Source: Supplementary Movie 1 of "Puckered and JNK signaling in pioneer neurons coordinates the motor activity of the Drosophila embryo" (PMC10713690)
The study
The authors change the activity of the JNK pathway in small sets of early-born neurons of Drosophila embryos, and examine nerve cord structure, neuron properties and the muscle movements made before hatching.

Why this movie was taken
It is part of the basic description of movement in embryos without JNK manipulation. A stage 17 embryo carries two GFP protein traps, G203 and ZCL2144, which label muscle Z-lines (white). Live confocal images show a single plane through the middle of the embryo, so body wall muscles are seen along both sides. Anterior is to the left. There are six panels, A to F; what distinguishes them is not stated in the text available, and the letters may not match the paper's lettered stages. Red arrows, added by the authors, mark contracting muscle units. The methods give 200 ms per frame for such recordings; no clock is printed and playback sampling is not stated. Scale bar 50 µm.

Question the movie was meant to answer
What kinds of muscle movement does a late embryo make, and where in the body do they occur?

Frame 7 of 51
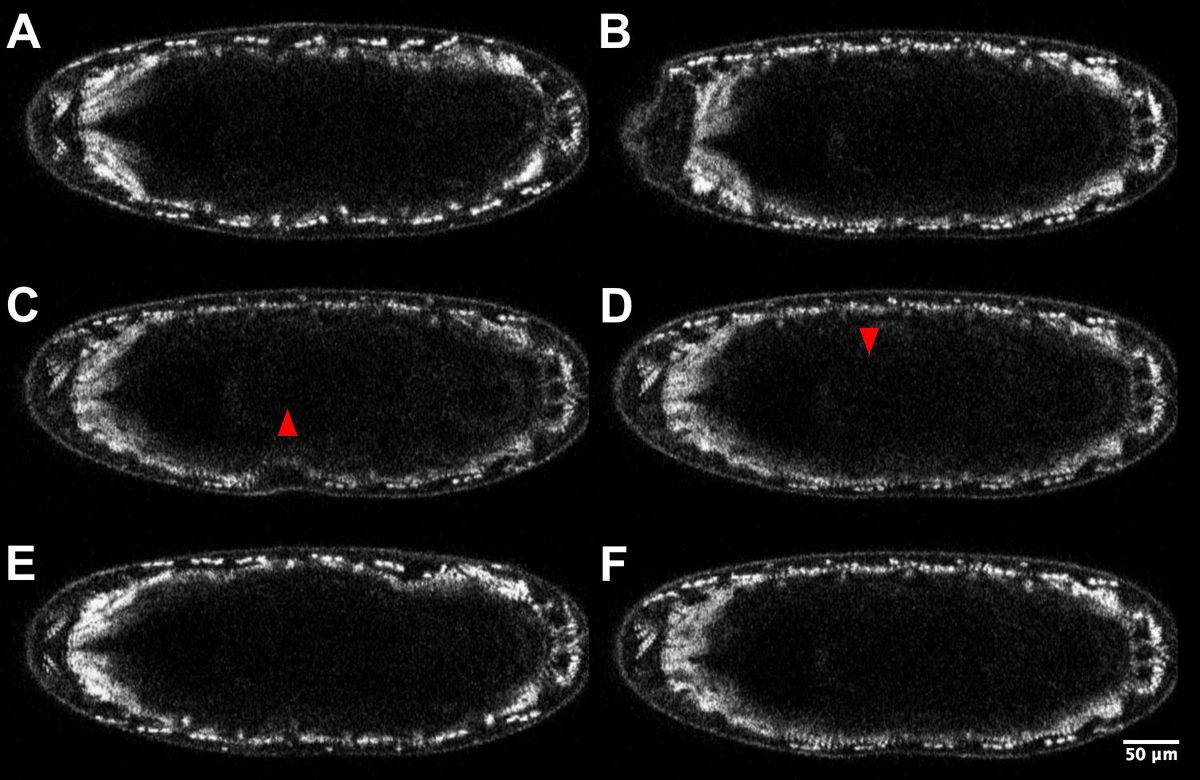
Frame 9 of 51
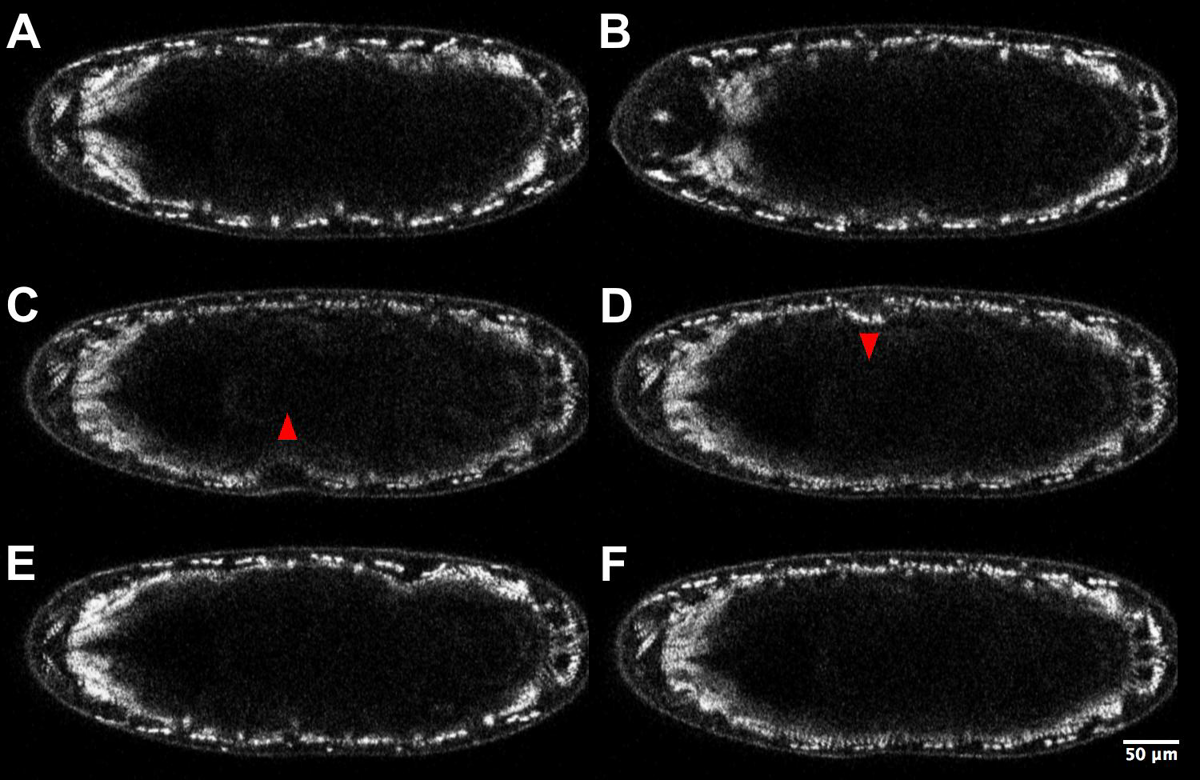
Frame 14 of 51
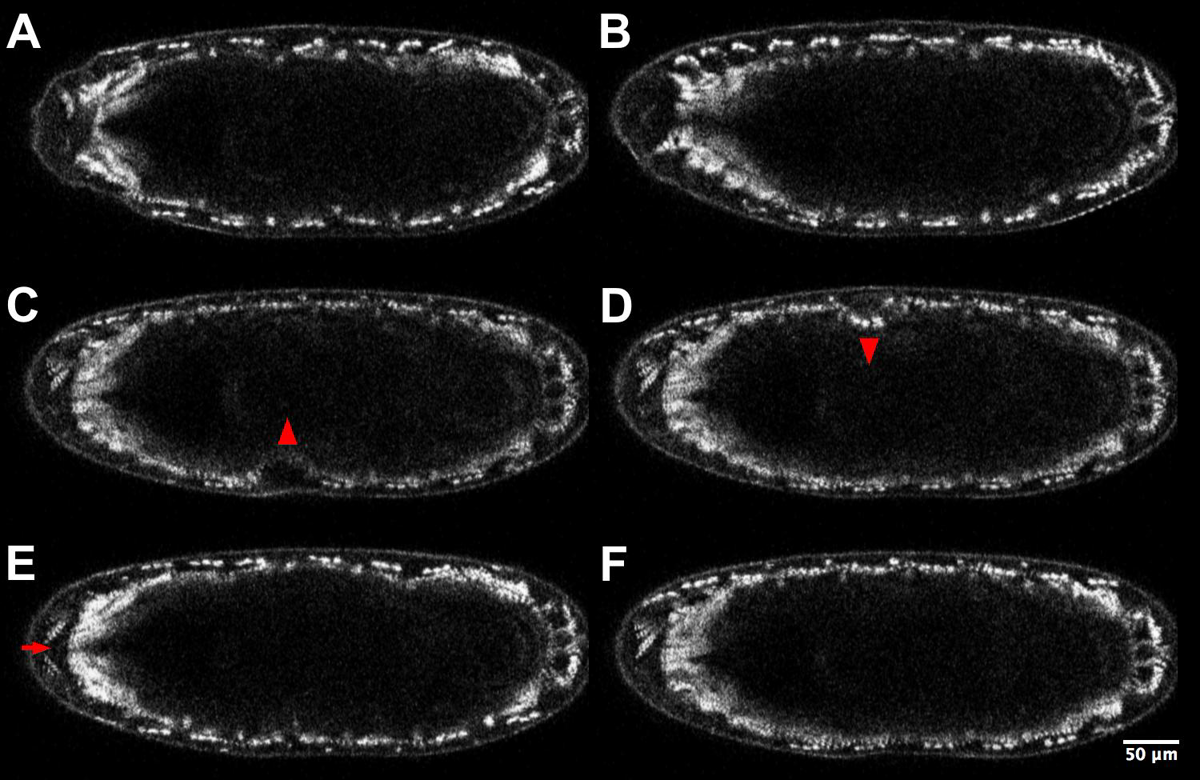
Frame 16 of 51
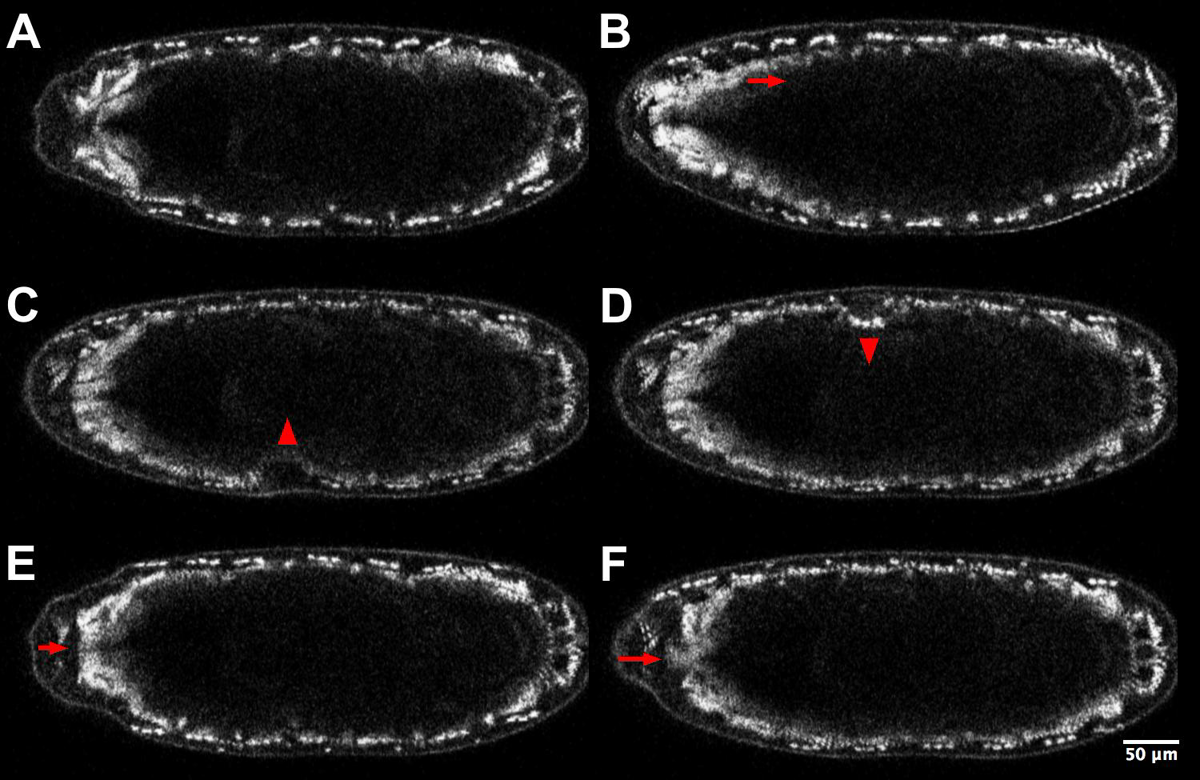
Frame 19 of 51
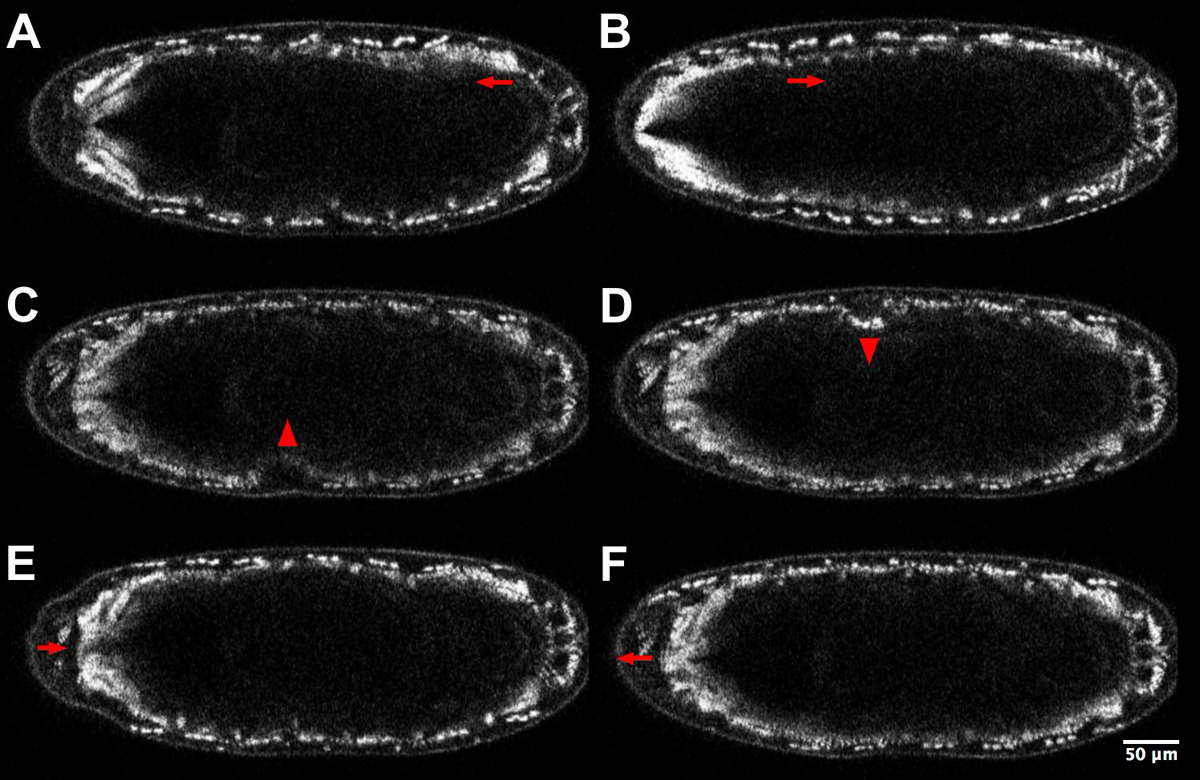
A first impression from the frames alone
Isolated body wall units show a long plateau contraction instead of a twitch. Seen: D's unit shortens and bows inward between frames 7 and 9, stays almost unchanged to about frame 36, drops sharply over frames 37-39, then settles slowly. C's unit behaves similarly from about frames 2-6 to the late 30s. Neighbours and the opposite flank hardly move. Two separate clips share a rapid on, about 30-frame plateau, and off, perhaps 6 s if every 200 ms frame was kept. Background: local embryonic movements are usually called twitches. Inference: this looks like a bistable or tonic state (persistent motor neuron firing, sustained muscle calcium, or a slow-relaxing latch) with an active end. The notes report the persistence but not the shared plateau and two-phase release.

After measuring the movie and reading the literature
Some embryonic muscle "twitches" are held for seconds
In two clips of fly embryos, a patch of body wall muscle stays pulled in for about 30 to 35 frames (6 to 7 seconds if no frames were dropped), but one of the two keeps wavering, and ten further events traced by hand in the paper's other movies last from a few frames to more than fifty, so a fixed-length on/off state is unlikely.

No calcium or nerve activity was recorded, so nothing here tests why these muscles stay pulled in. What can be tested is the shape and length of the events.

Late fly embryos make small one-sided contractions before they can produce waves of crawling. The source paper calls them "brief, isolated, unilateral twitches". The first reader noticed that two of them, in panels C and D, look held, and suggested a bistable or tonic state.

The hold is real in 2 of 2 events. In D one muscle unit bows inward by about 16 px (15 µm), over 40% of it in the single step from frame 7 to 8, stays in until frame 36, then returns with a time constant near 3.6 frames, leaving about 4 px unrecovered. The borders of the segment draw together by about 8 px and spring back by frames 38-39, so this is shortening and not only a sagging wall. In C a dark gap opens at frame 3 and stays open to about frame 37.

A shared, steady plateau is not supported: it is steady in 1 of 2. C builds up over several frames and then wavers, with a scatter of 2.0 px against 0.29 px in the same panel afterwards and 0.12 px in a still panel; the pictures show the changes. This could be renewed contraction, but there is no rhythm, the two borders are only weakly opposed, and some tracking error is possible.

Other movies show no preferred length. Of four wild-type events traced in Movie 2, three lasted about 12, 17 and 55 frames and one at least 50; the longest may be partly a shift of neighbouring tissue. Six mutant events in Movie 3 range from a few frames to about 75 or more, and at least two fade slowly from the start, as passive recovery would. I picked these events by hand; an automatic finder failed on long ones and also returned many very short detections. A broad range is what the first reader said would refute the idea. The two main-movie clips were chosen by the authors and are 51 frames long, so similar lengths may be selection. Without a clock, seconds are an assumption.

The paper shows the C event as a snapshot and counts such events, but gives no durations in the parts read. The nearest other paper opened, PMC11175612, describes whole-embryo movement; the classic descriptions could not be read. What is left is modest: some one-sided contractions are held, for variable times. Active maintenance is the likeliest account (about 45%), passive recovery the main rival (about 30%). Muscle calcium imaging across many events would decide.

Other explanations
1. Bistable or tonic state of fixed duration (first reader), about 10%. For: D has a fast start, flat hold and abrupt end (1 of 2). Against: C is graded and unsteady; no common duration in 12 hand-traced events (2 main, 4 wild type in Movie 2, 6 mutant in Movie 3); the clips are 51 frames long and chosen by the authors. The test needed, an unbiased distribution of durations, was not achieved: the automatic finder failed for long events.

2. Brief contraction, then passive slow recovery or a wall that stays buckled, about 30%. For: at least 2 of 6 mutant traces start within a few frames and then fade slowly (x about 265 from frame 371; x about 460 from frame 679); the Movie 2 stage C unit stays displaced from about frame 79 until the next body wave near 135; D keeps an offset at frame 51. Against: D stays flat for 28 frames, then releases abruptly; C closes again. Needs muscle calcium; cannot be run here.

3. Editing, frame dropping or unequal playback, about 10%. For: no clock, playback sampling not stated. Against: no duplicates. Dropped frames cannot be excluded; D's first step takes one frame.

4. Focus change or drift, about 5%. Against: opposite-directed local landmark motion while panel F and D's opposite flank stay still. In C the opposite-flank control failed, so this is weaker there, and slight focus or sideways motion could add to C's wavering.

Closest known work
PMC10713690 (source; opened): the same events, shown and counted as unilateral twitches or constrictions. Left as new: their duration and the wavering in C.
PMC11175612 (nearest other paper opened, by keyword only): whole-embryo traces; disorganised myogenic phase from about 16 h, rhythmic bouts from about 18 h. Same behaviour at whole-embryo level; no single-segment durations in the passages read.
PMC4965782, PMC3616270, PMC3156121 (not opened, abstracts in search): local or segmental contraction in larvae, not isolated embryonic events.
Crisp 2008, Pereanu 2007, Carreira-Rosario 2021 and Zeng 2021 (cited) are the likeliest places for such durations; not found in the open searches and not read, so prior description cannot be excluded.

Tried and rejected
First crop of D missed the unit, redone. Duplicate-frame test: none. Automatic event finder: in Movie 2 stage A it returned 31 detections of 1-3 frames, many of them probably whole-body jolts, and it split or missed long events (stage B: 13 detections, 1-38 frames), so it is not used as a duration distribution; it does mean that short events may be common. Opposite-flank landmarks in C failed (correlation 0.23-0.35). No rhythm in C's wavering: autocorrelation shows no clear period. Left and right landmark residuals in C are only weakly opposed (correlation -0.22), less than a clean segment-wide re-contraction would give; in D they are -0.68. The one-frame drop in Movie 2 stage B was withdrawn as evidence because of a simultaneous whole-embryo jolt. Two-phase release in D: not formally compared.

